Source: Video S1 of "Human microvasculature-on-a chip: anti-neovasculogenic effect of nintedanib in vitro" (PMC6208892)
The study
The authors co-culture primary human umbilical vein endothelial cells (HUVECs) and normal human lung fibroblasts in fibrin gel in a microfluidic chip, where they assemble into a vessel network over 7 days, and test what the anti-fibrotic drug nintedanib does to such networks.

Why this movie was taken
It is part of the basic description of the model, apparently without drug (not stated for the movie itself). 70 kDa dextran carrying the red dye RITC was added to one of the chip's reservoirs, which feed the microchannels beside the round central chamber (2 mm wide, 100 µm high). Red shows the dextran only; cells are not labelled in this view. Trapezoidal pillars, with openings between them, separate the microchannel from the central chamber. Single panel, fluorescence microscope. The methods give one image every 10 s for dextran recordings, starting just before loading; no clock is printed, so this movie's exact timing is unsure. Printed scale bar 500 µm.

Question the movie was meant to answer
Where does the dye go over time after loading, and how is it distributed between the vessel network and the surrounding gel?

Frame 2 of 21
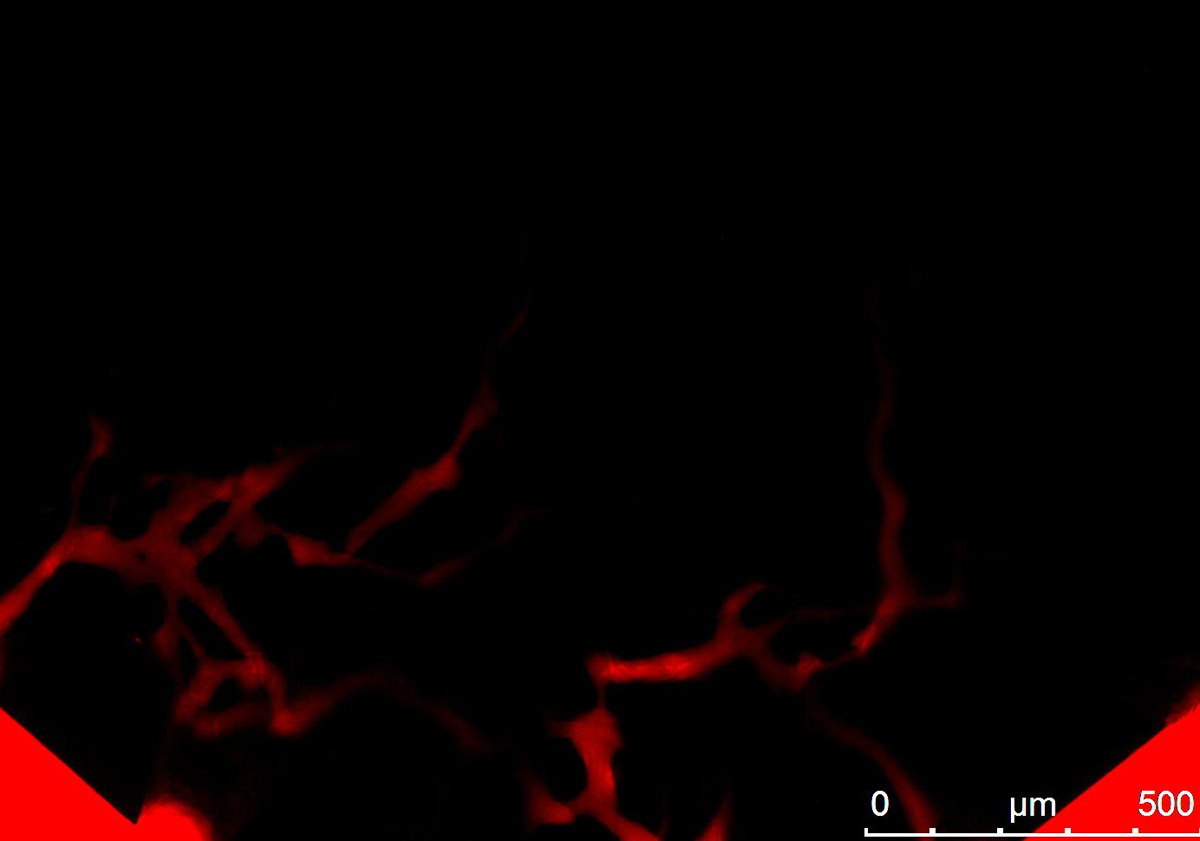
HUVECs have lined up into branching tubes within fibrin, with lung fibroblasts (unlabelled here) supplying matrix and growth factors that, in similar co-cultures, support and stabilise lumens. The 70 kDa dextran, close in size to albumin, tests two things: whether these tubes are hollow and open to the microchannel, and whether their endothelium holds back a large solute. An intact wall with closed cell junctions should let dextran cross only slowly; gaps or open ends would release it into the gel.

The network is already partly perfused. Dextran fills the channel, saturating along what look like the straight pillar faces, and has entered connected lumens roughly 20 to 50 µm wide, so endothelial cells at the openings have probably joined their lumens to the channel. Signal weakens away from the openings and fades out in the thinner distal branches, as expected of a filling front, though thin vessels also hold less dye. Tracer hundreds of micrometres inside suggests pressure-driven flow rather than diffusion alone, if only tens of seconds have passed.

The gel between branches remains dark, so no leak is detectable yet. One soft-edged patch beside the left pillar may be dye entering gel directly at the opening. The chamber's interior is still unfilled, so its vessels cannot be judged.

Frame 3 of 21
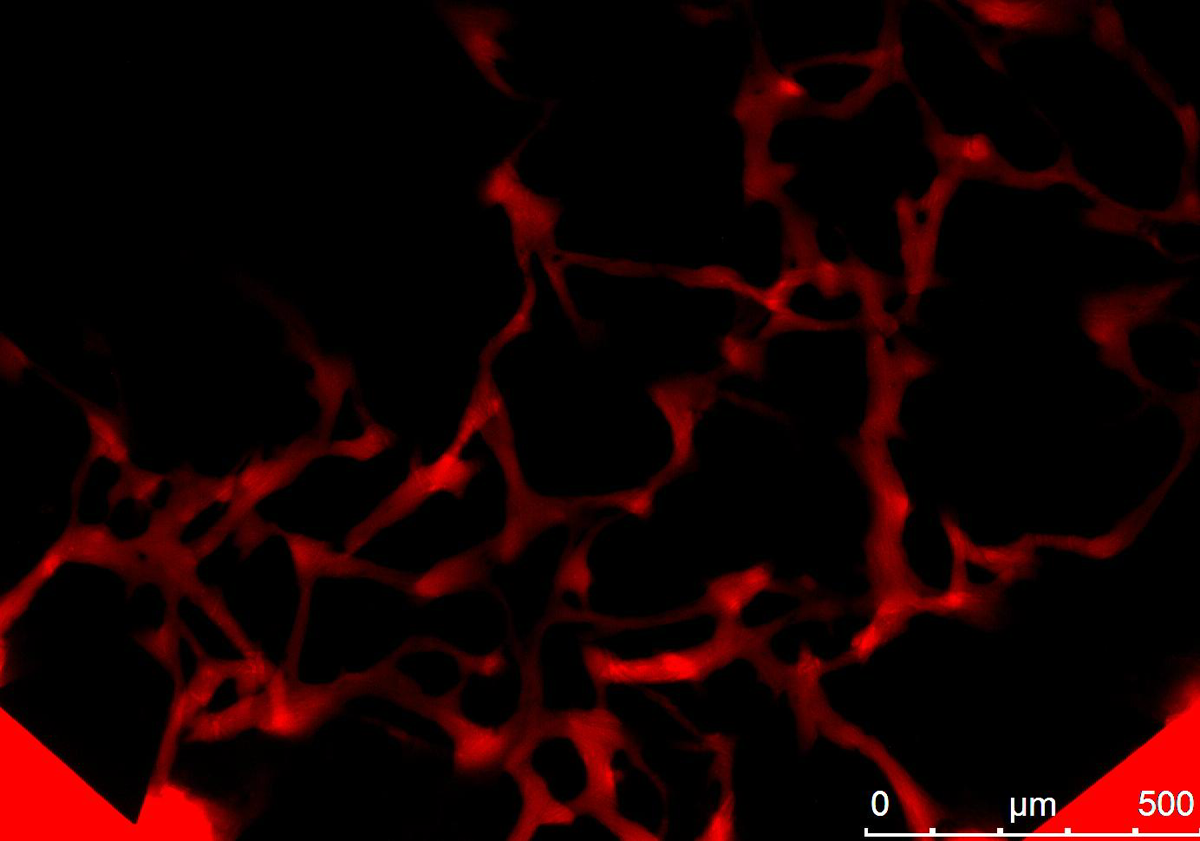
The vessels in the chamber's interior prove to be hollow and joined into one branching network. Within one frame, dextran ran from the faint ends seen before through the right-hand trunk, across loops and junctions, and out of the top of the field, more than 400 µm further. Molecules of this size would need roughly half an hour to diffuse that far, so if frames are about 10 s apart, pressure from the loaded reservoir is pushing fluid through the lumens. Branches that had faded out distally are now brighter and continuous with new segments, so that fading was mainly an advancing front.

Closed loops give the dye several parallel routes, so the filling direction of individual segments is unclear. A few stubs still taper out; they may be blind sprouts, narrow lumens or vessels leaving focus. The upper left remains mostly empty, perhaps reached later or poorly connected.

The gel inside the loops stays dark with mostly crisp vessel edges, so the endothelium retains dextran over this short interval. Outside vessels, dye has begun to bulge into the gel at the openings beside both pillars, by up to a few tens of micrometres, consistent with direct entry from the channel.

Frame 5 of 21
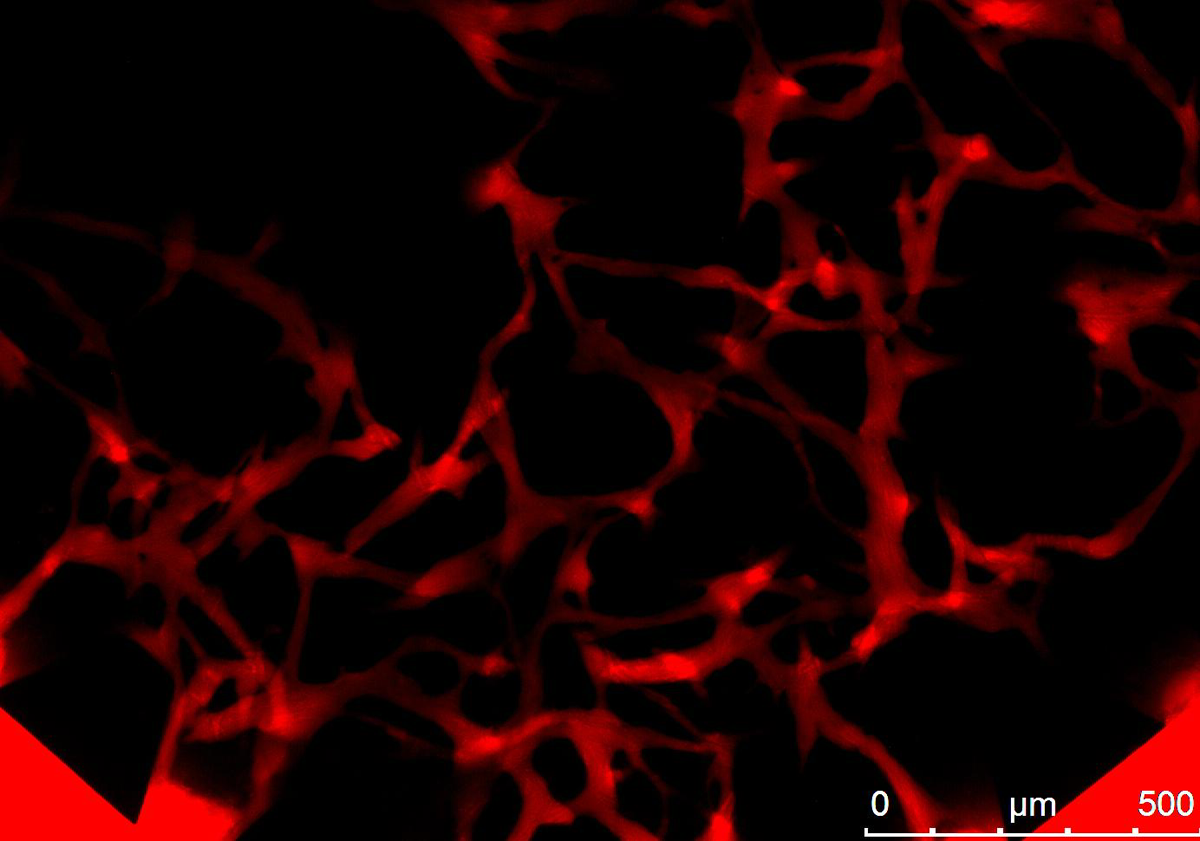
Slower side routes of the network are now filling, and the main trunk is still topping up. Trunk brightness rises by about a fifth near its base and by nearly half toward the top of the field, as expected if the lumens farthest from the channel approach the loading concentration last. Dextran has filled bridging vessels between the central loop and the right-hand trunk, and a wide structure at the right edge has brightened strongly. The central stub that tapered out earlier now joins the loop, so it was an open lumen not yet reached rather than a blind sprout. On the left, tracer advanced roughly 400 µm along a faint arcade to the field edge, mostly in the first half of the interval, showing that part of that region is connected. These branches probably fill late because they are narrow, or because they link points of similar pressure and so carry little flow. A short branch near the right pillar still ends in a taper and may be a true sprout.

The gel inside the loops remains dark, so the endothelium still retains dextran detectably well. Soft-edged dye spreads tens of micrometres at the openings beside both pillars, probably by diffusion through fibrin directly from the channel, though open or leaky vessel ends there could contribute.

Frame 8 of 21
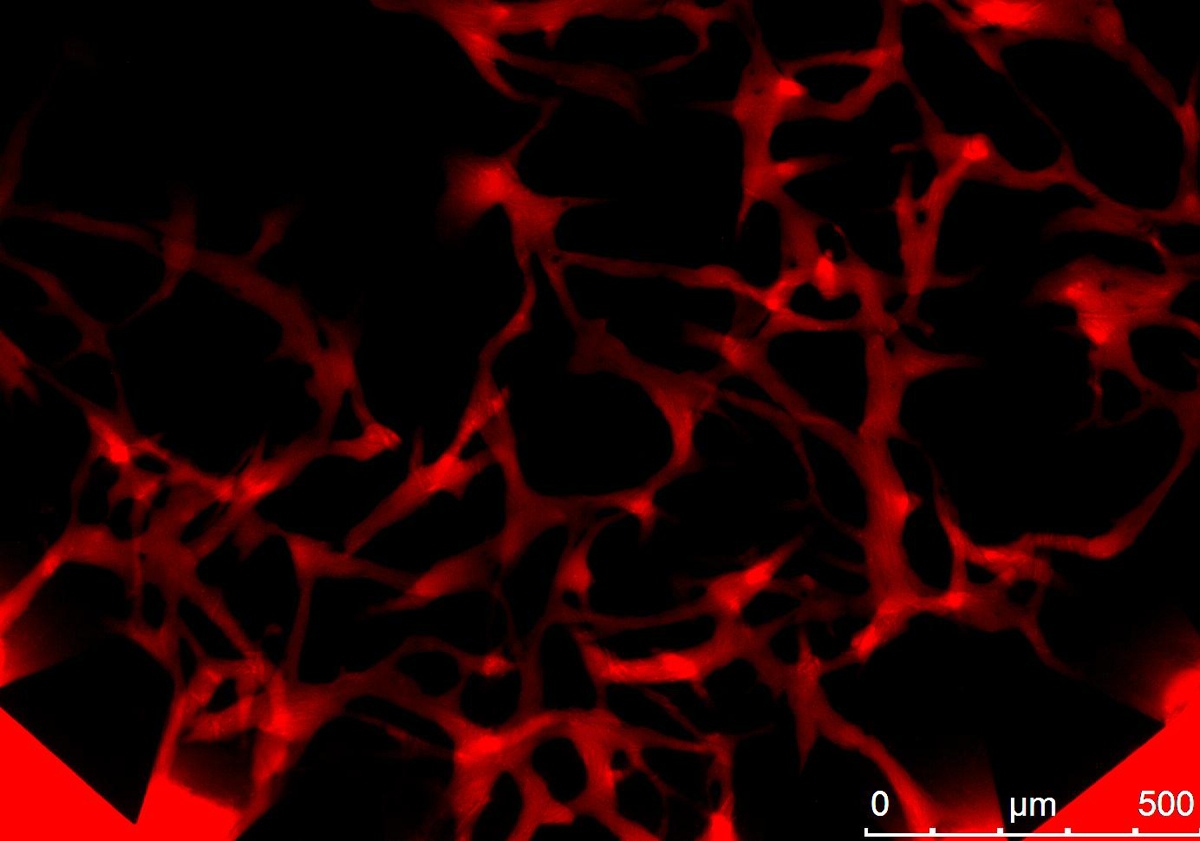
With the main routes loaded, dextran is now creeping into the network's dead ends and least-connected parts. The left arcade brightens gradually, and a curved branch near the top fills into a closed loop. Several tapered stubs off the right trunk gain tens of micrometres of signal, as does the short branch near the right pillar, so its earlier taper was partly an advancing front. Endothelial sprouts elongate over hours, so this is probably dye diffusing into existing blind lumens that carry no through-flow.

The first possible interior leak appears at the bright node on the edge of the empty upper-left region, where a soft halo spreads steadily away from the vessel. An open or immature sprout tip could release dextran there, though an out-of-focus lumen filling would look similar.

Dye also spreads further into gel at the openings beside both pillars. Most vessel walls remain sharp against dark gel, so the losses seen so far are local rather than a general failure of the endothelial barrier.

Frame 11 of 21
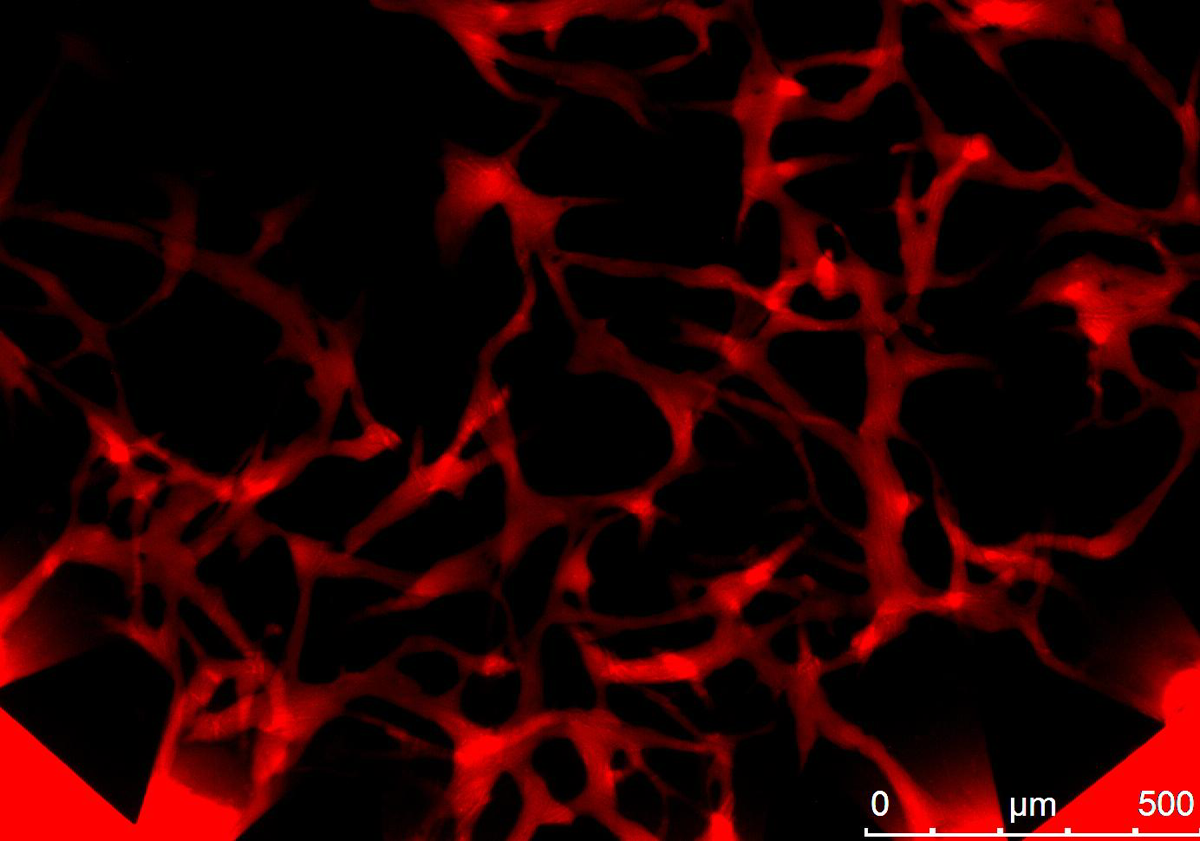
The trunk and central loops near the channel approach a plateau, and the main contrast is now between bare gel and gel shielded by endothelium. Dextran keeps spreading by tens of micrometres into fibrin at the openings beside both pillars, fading smoothly with distance as diffusion from the channel would. That works as an internal control: fibrin readily admits this 70 kDa tracer, so the dark gel beside loaded vessels is best explained by the endothelial wall holding dextran back. Slow leakage below detection remains possible.

The lower trunk and central loops gain only a few percent, though steady dye cannot show whether flow continues. Farther vessels lag: the upper trunk brightens by about a tenth, and the wide structure at the right edge by somewhat more. Faint ends also fill slowly, including short side branches on the left arcade and a patch in the far upper-left corner, probably through poorly perfused lumens. The branch along the right pillar now meets the dye entering from the channel, so it may be a thin connection to the opening rather than a blind sprout.

The halo at the upper-left node has grown into a flared, tapering shape with a clearer edge. That favours dye filling a blind or out-of-focus lumen over free escape, although a local leak is not excluded.

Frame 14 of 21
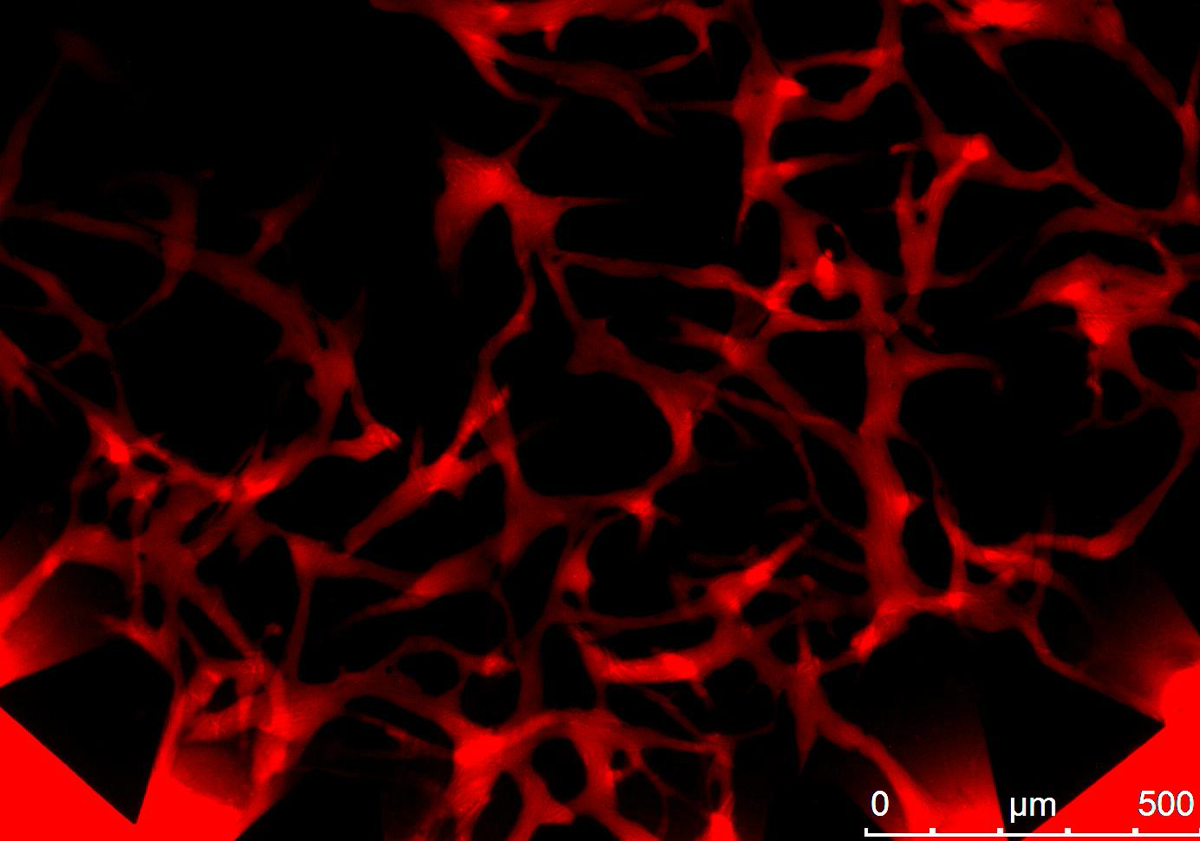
The network now behaves as a nearly filled reservoir: dextran in the main trunk and loops changes by only a few percent, while slow transport continues in bare fibrin and blind ends. At the channel openings beside both pillars, tracer fades smoothly into the gel over a little more than 200 µm. If frames are 10 s apart, diffusion of a 70 kDa molecule would give a characteristic spread near 150 µm in two minutes, with a fainter tail beyond. Little pressure-driven seepage through the fibrin is therefore needed to explain it, though some is possible.

The remaining filling is in side branches. A stub off the right trunk lengthens into a hooked tip, and a faint curved branch emerges above the left arcade, probably as dextran diffuses into existing lumens without through-flow. The flared structure at the upper-left node lengthens along a pointed, bounded outline, further favouring a lumen over a leak.

Gel enclosed by loaded interior loops stays dark, so endothelial retention still holds; a slow leak could remain undetected at this display level.

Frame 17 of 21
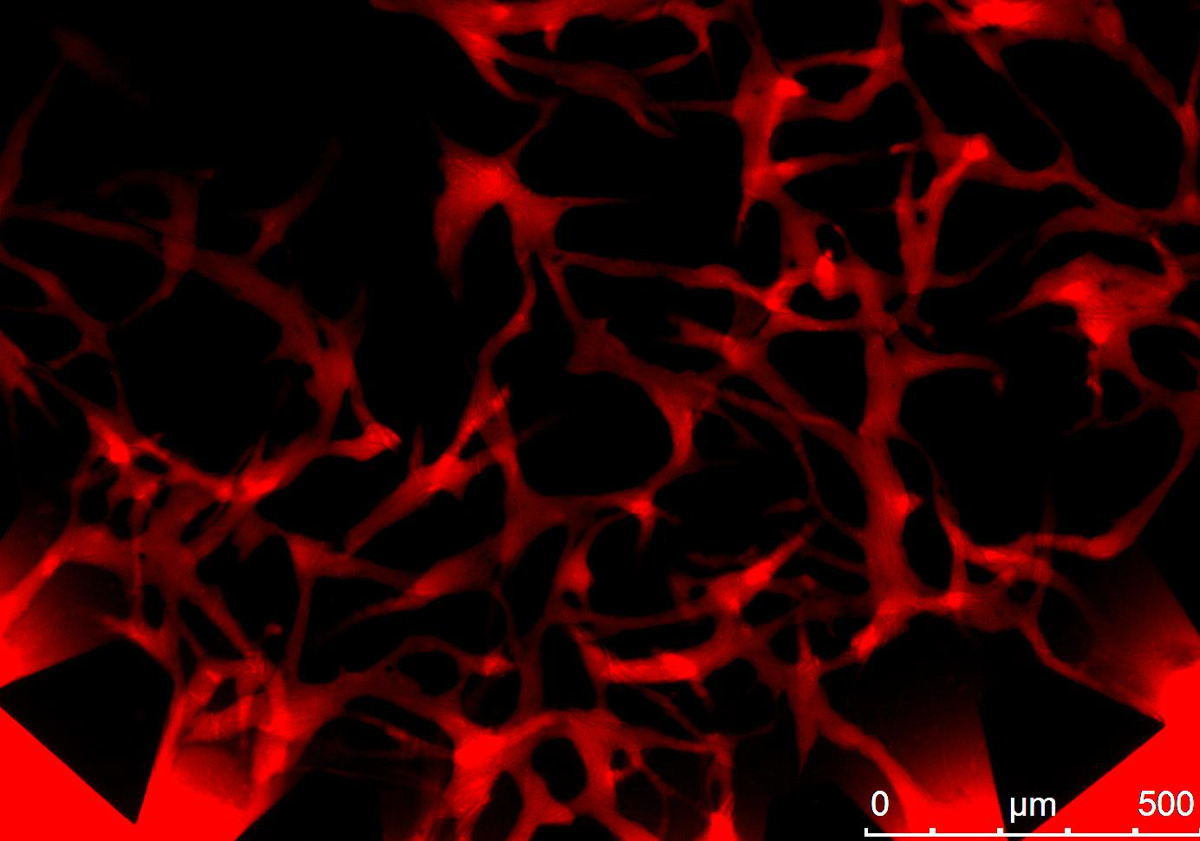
The main routes of the endothelial network have barely changed, while diffusion through bare fibrin continues slowly and without any step. The trunk and main loops gain only a few percent, so these connected lumens are probably near their final dextran level, whether or not flow continues. The left arcade still brightens by several percent, as expected of a more weakly supplied route.

Beside the right pillar, dextran in the gel spreads a little further in each frame and now bathes the outside of the thin vessels bordering that opening. The small patch of gel enclosed by those vessels also gains dye, but stays at roughly a third of the signal in the gel on the channel side, so the vessels probably hinder the spread, although distance alone could contribute. Near the openings, dye outside a vessel can therefore no longer be read as leakage; permeability is better judged in the interior.

There, gel beside loaded vessels remains dark, so retention still holds. Faint blind branches above the left arcade, the far upper-left patch, the flared node and the hooked tip all gain signal, consistent with slow diffusion into lumens that already existed.

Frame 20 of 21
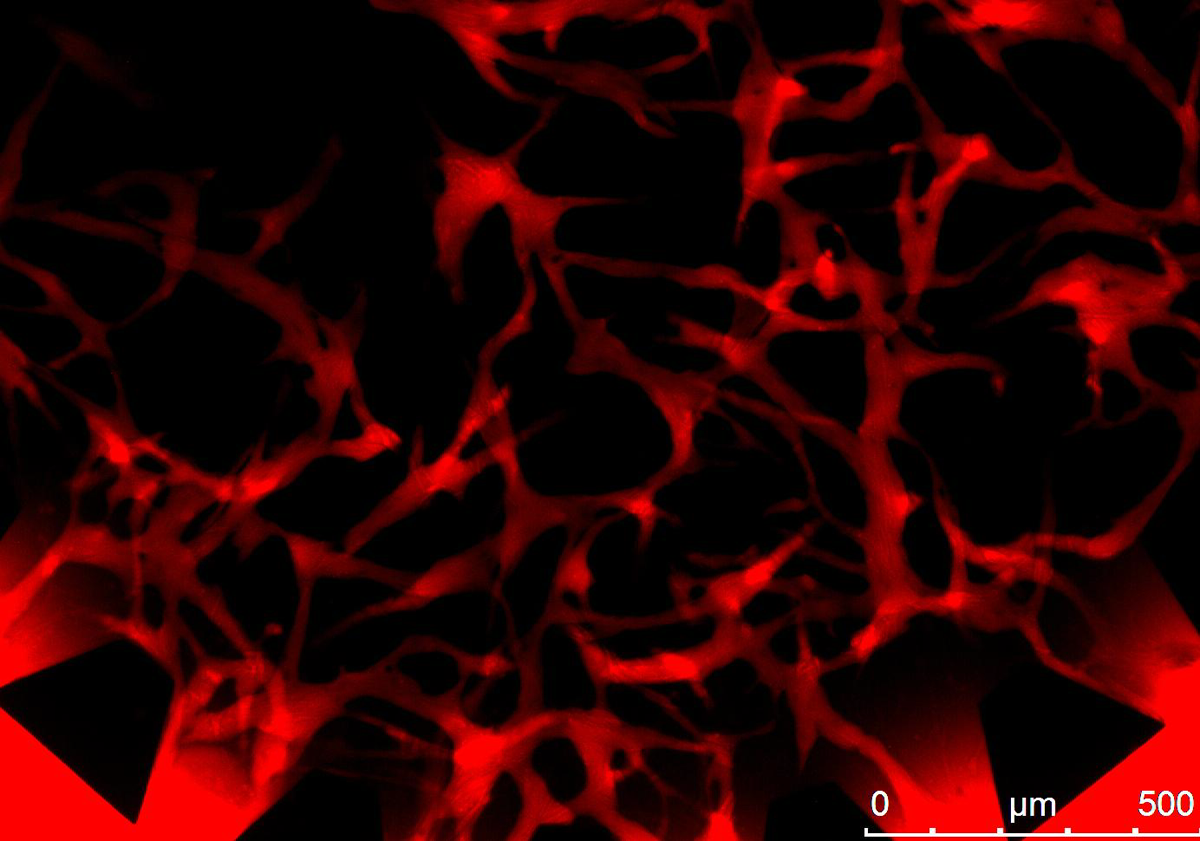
The endothelial network splits into full and still-filling parts: dextran in the trunk and main loops is nearly level, while weakly supplied and blind lumens keep gaining. The left arcade rises by several percent, and the hooked tip, the flared node's lower point and the long side branch above the arcade brighten clearly. Tracer already in the vessels is neither visibly draining nor escaping on this timescale, although a level signal cannot show whether flow continues.

Diffusion in bare fibrin also goes on. Beside the right pillar, the faint edge of the dextran gradient creeps inward past the pillar's inner corner, toward the vessels at the trunk's base. Its gradual, smooth advance fits diffusion down a flattening gradient. The gel pocket ringed by thin vessels there nearly doubles its faint signal yet remains less than half as bright as the gel facing the channel, so the endothelium probably slows entry without excluding the tracer.

Interior gel remains dark beside loaded walls, and the trunk's edges have not broadened. For an albumin-sized solute, that is the selective retention expected of joined endothelial cells, which in vivo helps hold plasma protein and fluid inside vessels. Slow leakage would need longer, quantitative recording to detect.

